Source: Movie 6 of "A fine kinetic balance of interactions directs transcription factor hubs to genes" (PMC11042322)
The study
The authors use live light-sheet imaging, single-molecule tracking and genomics in early Drosophila embryos to ask how the transcription factor Zelda is distributed in the nucleus and how it is brought to its target genes. They compare the normal protein with versions altered in the DNA-binding or disordered regions.

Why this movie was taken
It is the record of the normal protein, for comparison with the mutants. A living embryo carries Zelda tagged with mNeonGreen at its own gene (green; brighter means more tagged Zelda). It is filmed through nuclear cycles 12 to 14. Single panel: a lattice light-sheet volume drawn in 3D inside a box outline. According to the methods, volumes are 18.9 µm deep with planes 0.3 µm apart, and about 5.5 s separates stacks; whether every stack is shown is unsure. The printed clock (h:min:s) runs from 0 to about 50 min 40 s. Scale bar 5 µm.

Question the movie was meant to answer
How is Zelda distributed inside nuclei, and does this distribution change over time within and between nuclear cycles?

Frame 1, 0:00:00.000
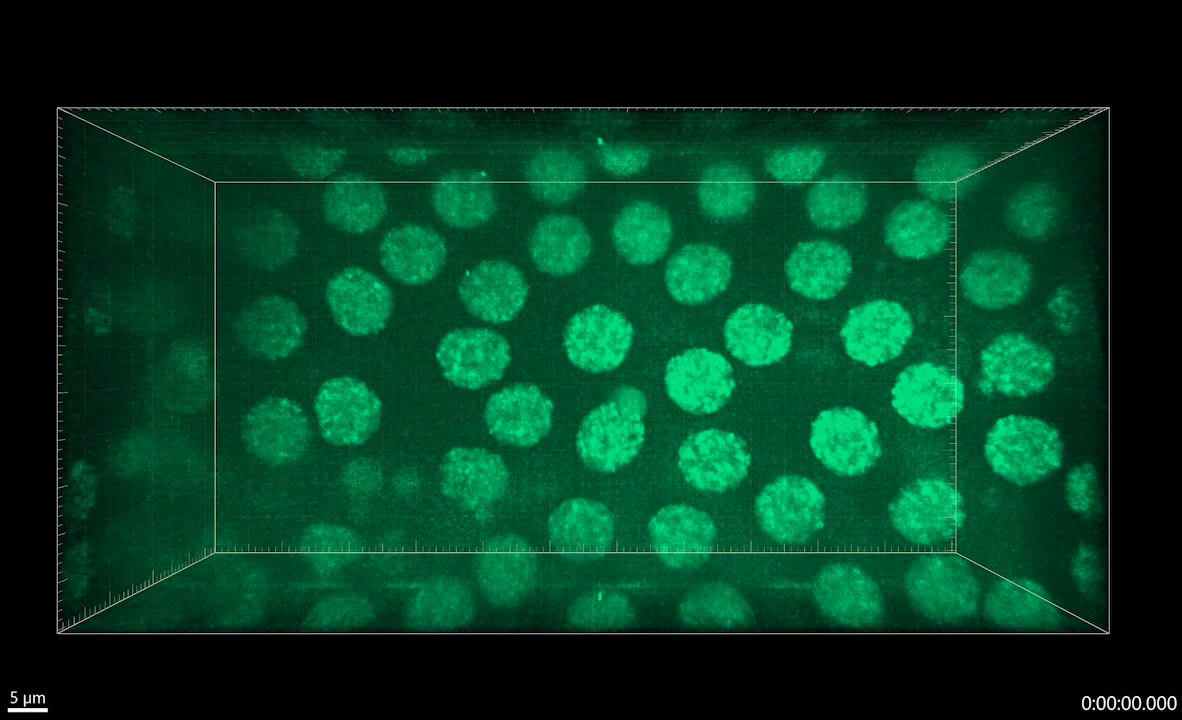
The nuclei here belong to a syncytial fly embryo: they share one cytoplasm just beneath the surface and divide almost synchronously, with no membranes between them yet. Zelda, translated from maternal mRNA, is a pioneer factor. In other work, its zinc fingers bind CAGGTAG-like motifs even in nucleosomal DNA, opening enhancers and promoters so that factors such as Bicoid and Dorsal can act and the zygotic genome can switch on. Its long disordered regions are thought to help it concentrate locally. Because each mitosis largely strips Zelda from chromosomes, the protein must re-enter nuclei and find its targets again within minutes. The movie follows that cycle with the tagged normal protein, as the reference for the mutants.

The nuclei are now in interphase, presumably of cycle 12 given their wide spacing and the recording's range. They are round and strongly enriched in Zelda over a dim cytoplasmic pool, so import and retention are well established. Inside, Zelda is uneven, forming many small dense patches separated by poorer zones, which probably reflects binding to accessible chromatin plus local clustering; the frame cannot separate these. Brightness differences between nuclei probably owe much to depth and embryo curvature, so they need not mean different Zelda levels.

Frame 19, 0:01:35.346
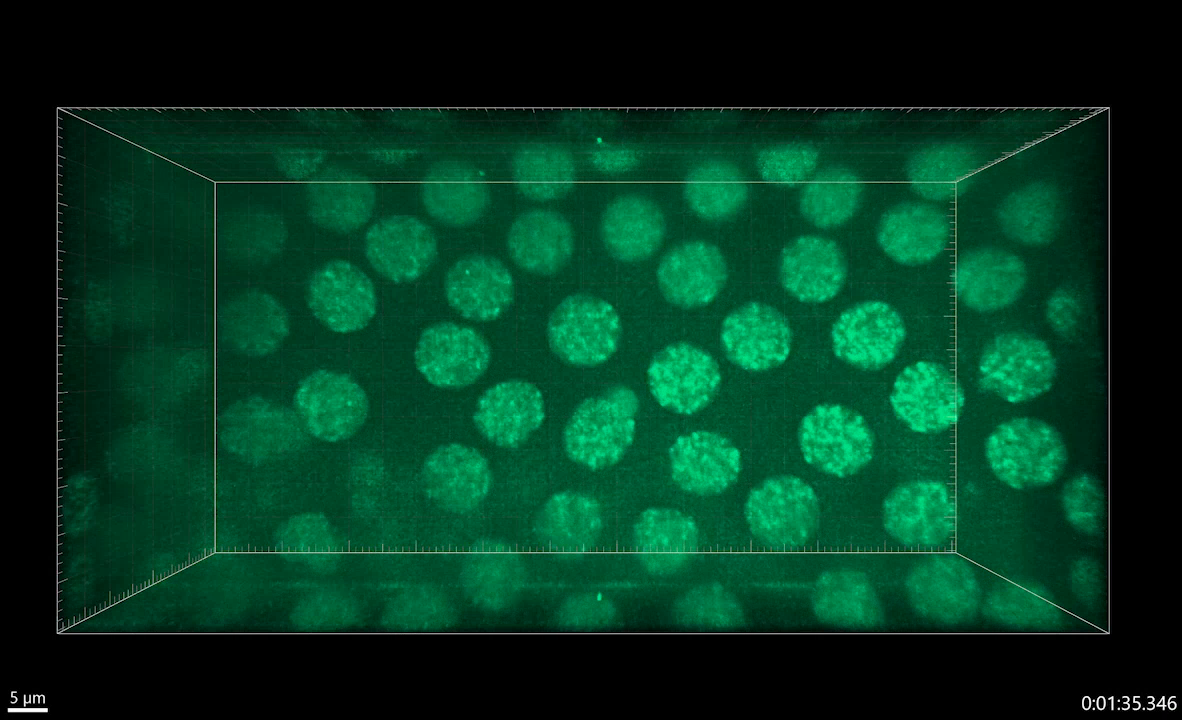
The nuclei stay in interphase and keep most of their Zelda, while its patchiness becomes easier to see. Between 0 and about 1.5 minutes, the broad bright patches in the brightest nuclei separate into distinct foci over a dimmer nucleoplasm. Much of this need not be Zelda moving: those nuclei start at the top of the display range, where neighbouring patches merge, and the grain of the pattern hardly changes as they dim. In other work, Zelda stays bound for only seconds and its hubs are short-lived (PMC6307861), so the foci are probably continually renewed rather than fixed; individual ones cannot be followed reliably here.

Nuclear Zelda dims by roughly a tenth across the field, while nuclear outlines remain round, sharp and nearly constant in size. Dilution by swelling is therefore hard to support over this short interval. Net export, turnover or bleaching could each contribute, and bleaching alone could explain much of the dimming. No nucleus shows condensing chromosomes or loses its boundary, so this is not yet mitotic release. The nuclei also drift slightly together, consistent with their sharing a moving cortical cytoplasm.

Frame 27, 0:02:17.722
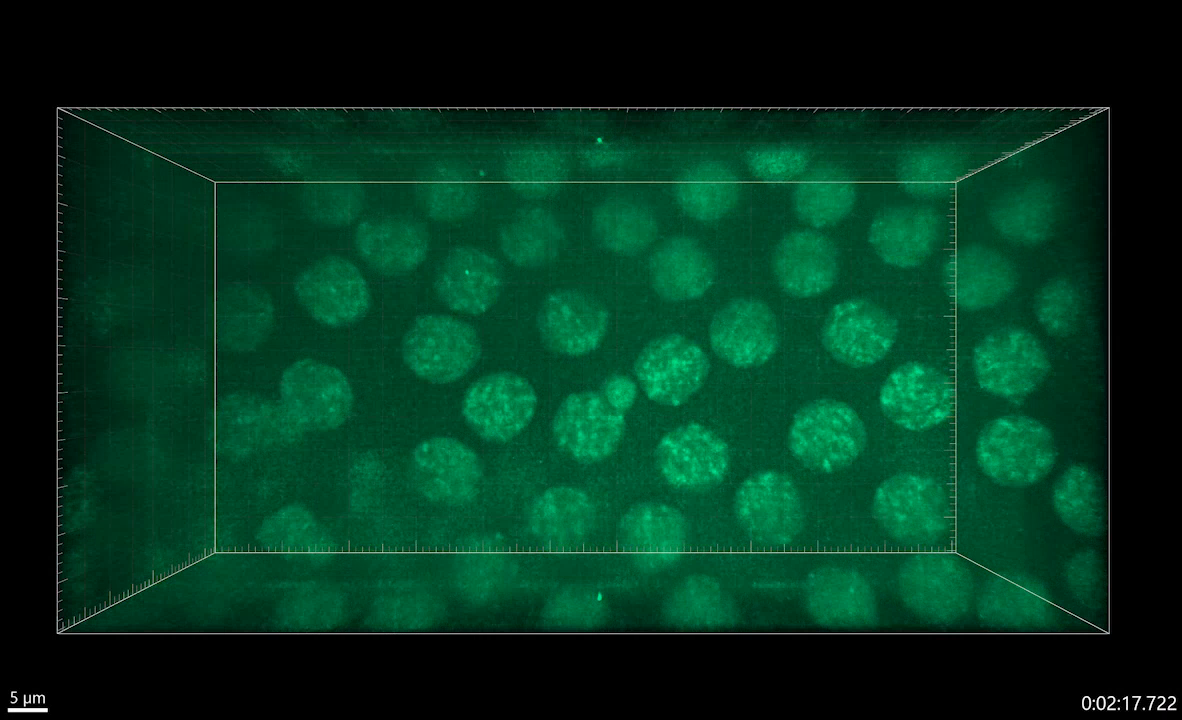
The nuclei appear to be losing Zelda as the interphase nears its end. Over about 40 seconds they dim steadily, while the cytoplasm between them becomes slightly brighter. Bleaching should darken both, so this weakens my earlier suggestion that bleaching alone explains much of the dimming; net leakage or export into the shared cytoplasm now fits better, unless display scaling contributes. The envelopes probably begin to lose their retention of Zelda before mitosis, but outlines stay round and nuclear size barely changes, and I see no clear condensed chromosomes.

In the best-resolved nuclei, foci become about a fifth fewer, without becoming clearly finer, and those that remain stand out over a dimmer nucleoplasm. That is expected if some binding sites empty as the free pool falls. Loss is uneven: some nuclei are nearly smooth while neighbours keep foci, reflecting depth or slightly staggered timing.

One nucleus has a small, smooth companion that becomes more distinct from it. It could be a micronucleus or bleb holding Zelda with few resolvable foci, but its origin is unclear.

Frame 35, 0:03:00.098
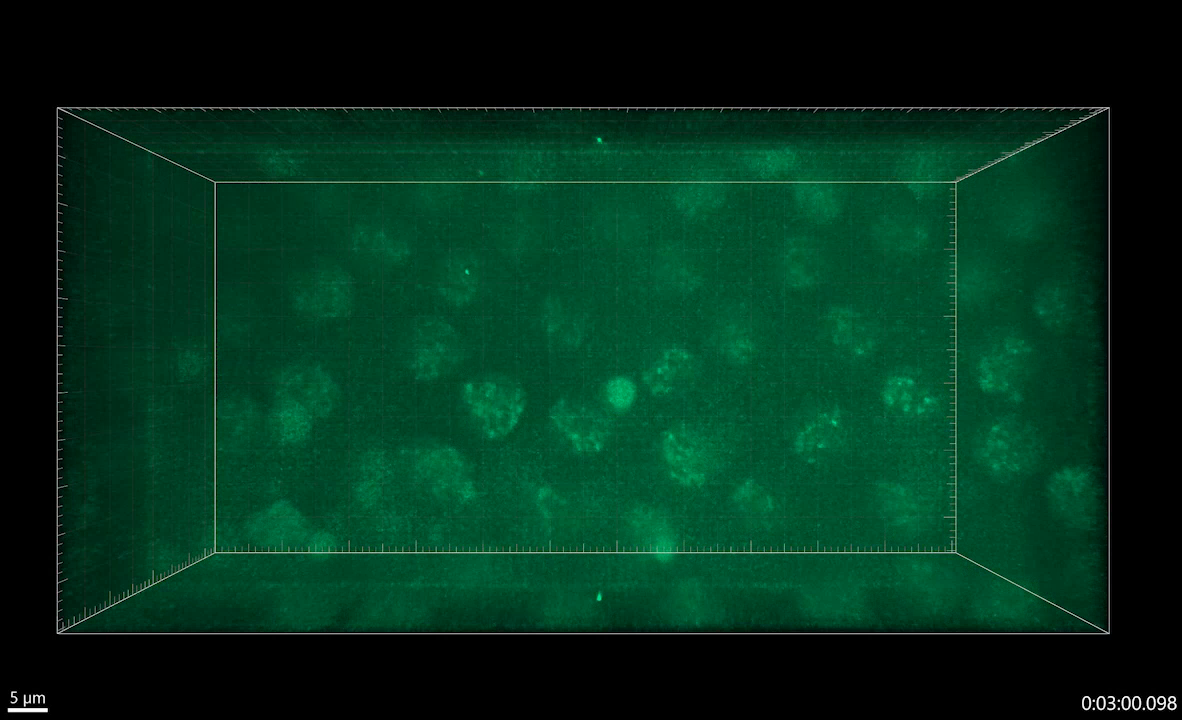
The nuclei now enter mitosis and release most of their Zelda. Over about 40 seconds the nucleoplasmic pool drains at a fairly constant pace until many nuclei barely exceed the cytoplasm, which brightens slightly. Such rapid loss fits Zelda spilling out as the envelope becomes permeable; in other work, fly embryos open it first near the spindle poles.

The remaining Zelda contracts from round, filled nuclei into smaller, irregular clusters or crescents of foci, often off-centre. These probably mark condensing chromatin in prophase to prometaphase, where bound Zelda leaves later than the free pool. In other work, Zelda stays associated with chromatin until the end of prophase, as the cytoplasm around the nucleus brightens (PMC6307861). Without a DNA marker, I cannot tell which regions retain it. Some nuclei empty sooner than others, through staggered timing or depth.

The small companion stays round, smooth and bright while its neighbour empties. This argues against a bleb continuous with that nucleus and suggests a separate compartment with an intact envelope, perhaps a micronucleus, although a Zelda-rich aggregate remains possible.

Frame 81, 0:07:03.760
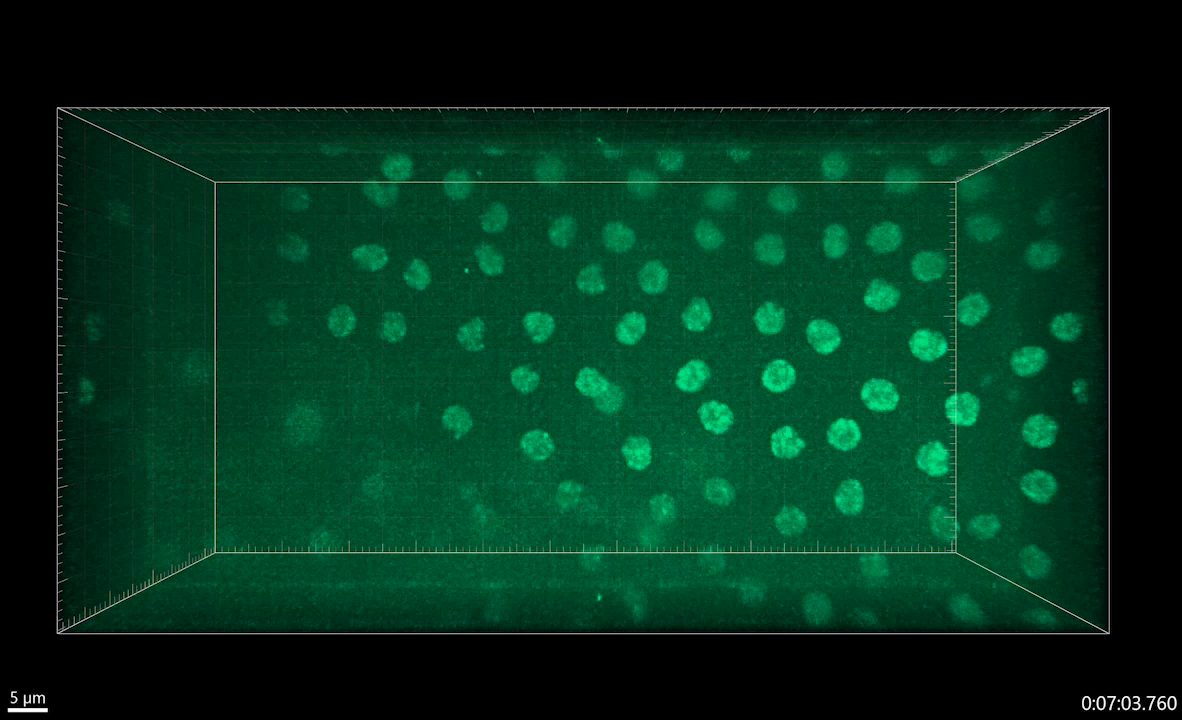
The embryo has completed a mitosis, probably cycle 12 into 13, and its daughter nuclei are rapidly reloading Zelda. The last foci vanish within about 40 seconds, and for roughly two and a half minutes Zelda is nearly uniform in the shared cytoplasm. No chromosome-shaped enrichment stands out, so retention on mitotic chromosomes is low or below detection, as reported in other work (PMC6281682). Faint spots reappear near 6:21; about 40 seconds later, more numerous, smaller nuclei are bright as the cytoplasm darkens. That coupling points to import from the existing pool once envelopes reseal, rather than mainly new synthesis. Zelda is already patchy in these compact nuclei, so it probably engages chromatin as it decondenses, although small volume also concentrates it. Dimmer nuclei on one side may reflect a mitotic wave or depth.

The bright companion and several deeper, blurrier bodies keep Zelda throughout mitosis. My micronucleus idea now looks less likely: non-dividing yolk nuclei or nuclei dropped from the cortex fit better, though their identity is unproven. The companion loses brightness gradually, beginning during mitosis and before its neighbours refill.

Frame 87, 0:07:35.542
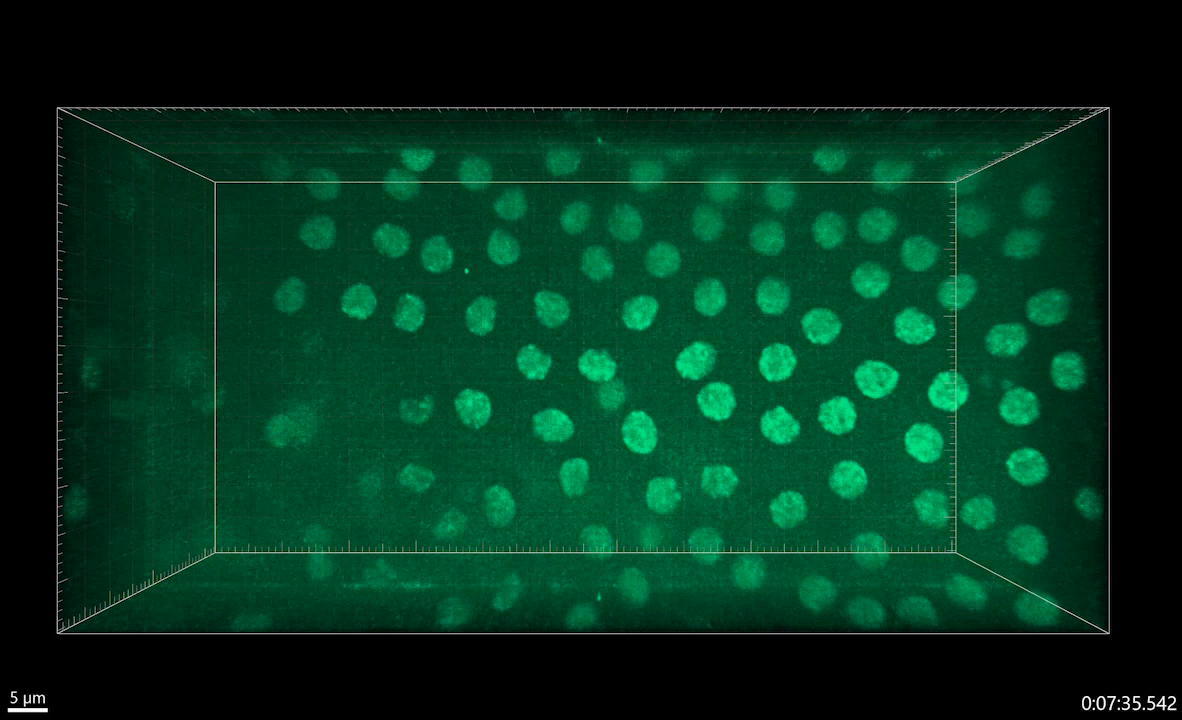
The daughter nuclei keep importing Zelda as they expand into early interphase, presumably of cycle 13. Over about 30 seconds they become larger and rounder, yet most stay as bright or brighter while the surrounding cytoplasm darkens. Uptake must therefore outpace dilution by swelling, as expected if resealed envelopes pull in the shared pool. Nuclei that were faint a moment ago, mainly on the lagging side, also fill in. That fits slightly staggered mitotic exit, though some may simply be moving into better view.

Inside, the few clumps per nucleus become more numerous, from about six to nine in the best-resolved nuclei, over a fuller nucleoplasm. Their spacing hardly changes while nuclear area grows by about a third. Probably chromatin is decondensing and opening sites while free Zelda accumulates between them; binding itself is not resolved.

The cortical nuclei shift together, but the companion barely moves, so its neighbour slides away from it. This further supports a separate, probably deeper body rather than an attached bleb. A deeper body elsewhere also moves independently of the cortical layer.

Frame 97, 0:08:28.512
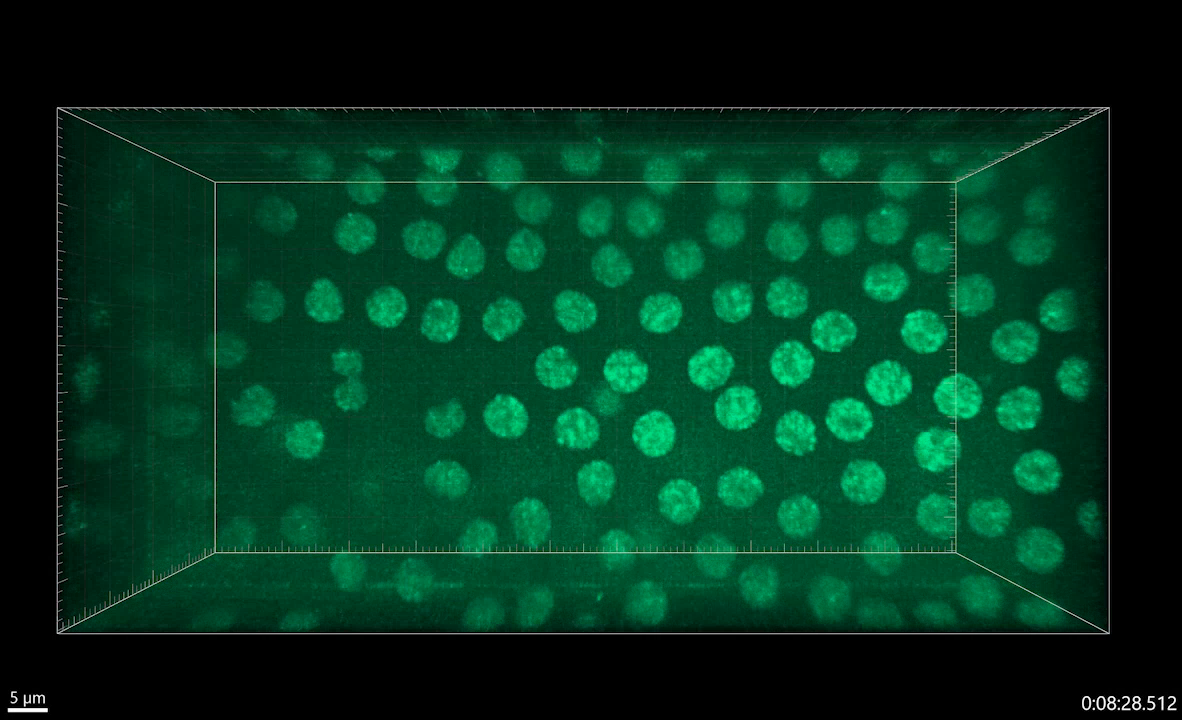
The young nuclei, presumably in cycle 13, keep swelling and taking in Zelda, which is becoming organised into a more contrasted internal pattern. Over about 50 seconds, oval or angular nuclei round up and widen by about 17%, yet stay about as bright. Nuclear volume would grow by more than half, so total nuclear Zelda has probably risen by a similar amount, with import keeping concentration steady instead of raising it as before.

Inside, Zelda forms a mesh of small bright patches separated by darker gaps, clearest in the best-resolved nuclei. Patches multiply as the nuclei enlarge and stand out more, without becoming finer. Decondensing chromatin probably offers more sites, with local clustering adding contrast, while the gaps may be Zelda-poor compartments.

On the lagging side, more nuclei emerge, including two small, close-set ones that may be late sisters; staggered exit or entry into the imaged depth could explain them. The companion fades further while the cortical nuclei slide past, supporting its separate position.

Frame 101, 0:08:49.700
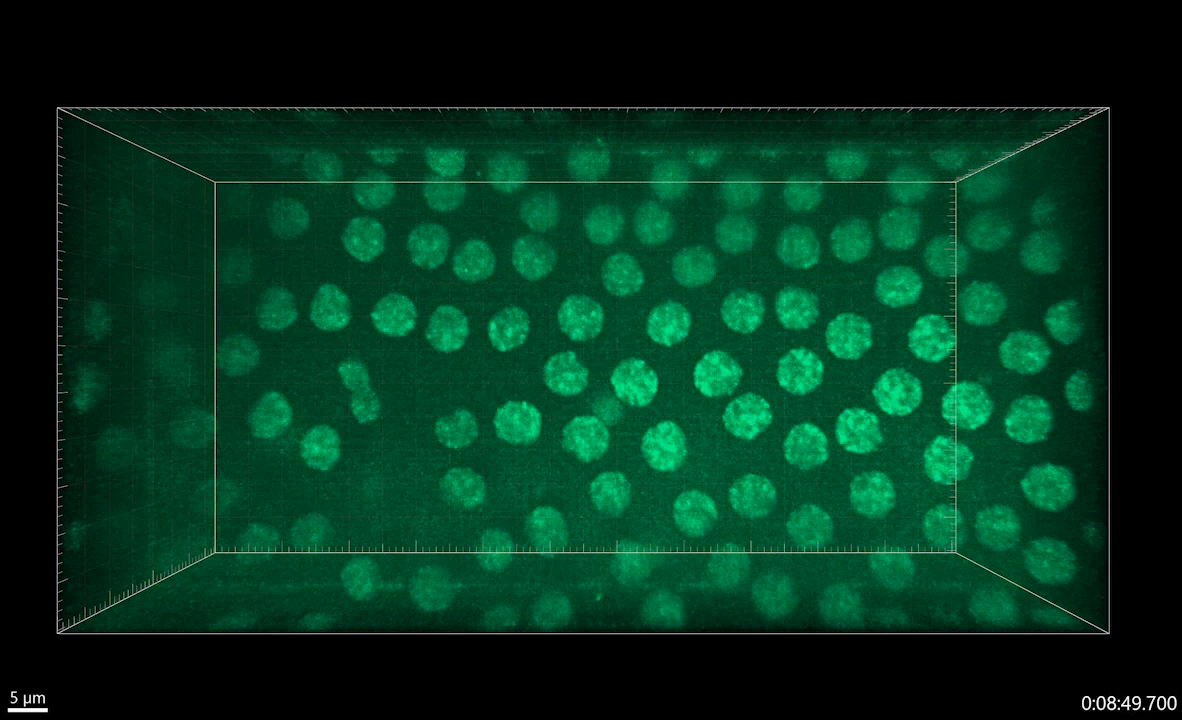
The cycle 13 nuclei are still swelling and importing Zelda in early interphase. Over about 20 seconds they stay about as bright yet widen by about 5%, which would add some 16% to their volume. Total nuclear Zelda has therefore probably risen again, and swelling is only slightly slower than in the previous minute.

Inside, Zelda's foci become a little more numerous as the nuclei enlarge, with darker gaps opening among them. The pattern rearranges within seconds while nuclear outlines persist. Zelda exchange, chromatin movement and nuclear rotation could all contribute, so this does not measure how long molecules stay bound.

The two small, close-set nuclei on the lagging side draw into contact and now look joined, without rounding up or growing like their neighbours. That makes simple late exit a less complete explanation than I suggested. They may be sisters that separated poorly, perhaps with a chromatin bridge, or nuclei that collided, although overlap in depth could mimic a junction. Both retain Zelda, so import still works. In other work, such faulty nuclei are often dropped from the cortex; no such removal is visible here.

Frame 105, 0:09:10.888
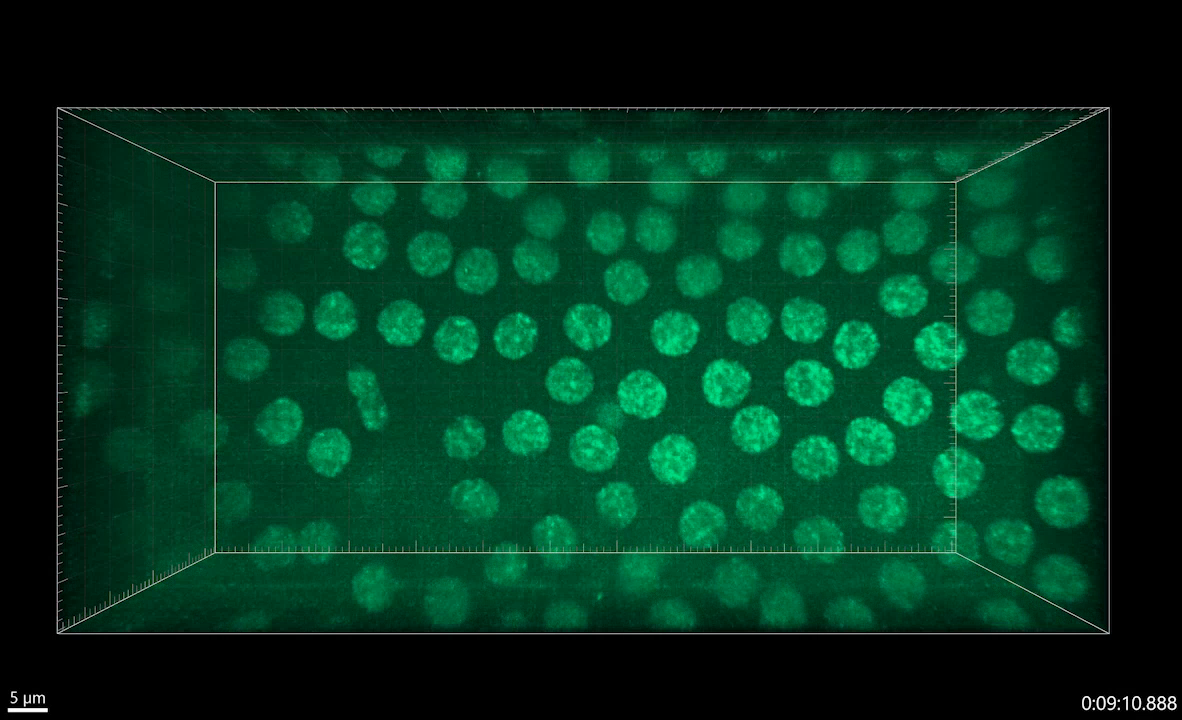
The cycle 13 nuclei go on swelling while they finish rounding up, and Zelda import nearly keeps pace. Over about 20 seconds they widen by another 5% and dim only slightly, so total nuclear Zelda probably rises by about a tenth; a steady state has not been reached. Inside, the Zelda mesh keeps rearranging from one stack to the next, and some of the best-resolved nuclei show rounded Zelda-poor gaps among the bright patches. The contrast between patches and gaps is still increasing. The gaps are probably regions with little accessible chromatin, perhaps heterochromatin or forming nucleoli, but no marker identifies them.

The joined pair on the lagging side now looks like one dumbbell, with Zelda continuous across a broader neck. Its two halves travel together with the cortical layer, which makes chance overlap in depth less likely and favours a real connection, either sisters that failed to separate or nuclei fusing after contact. It still does not round up, yet it retains Zelda, so its envelope probably remains import-competent.

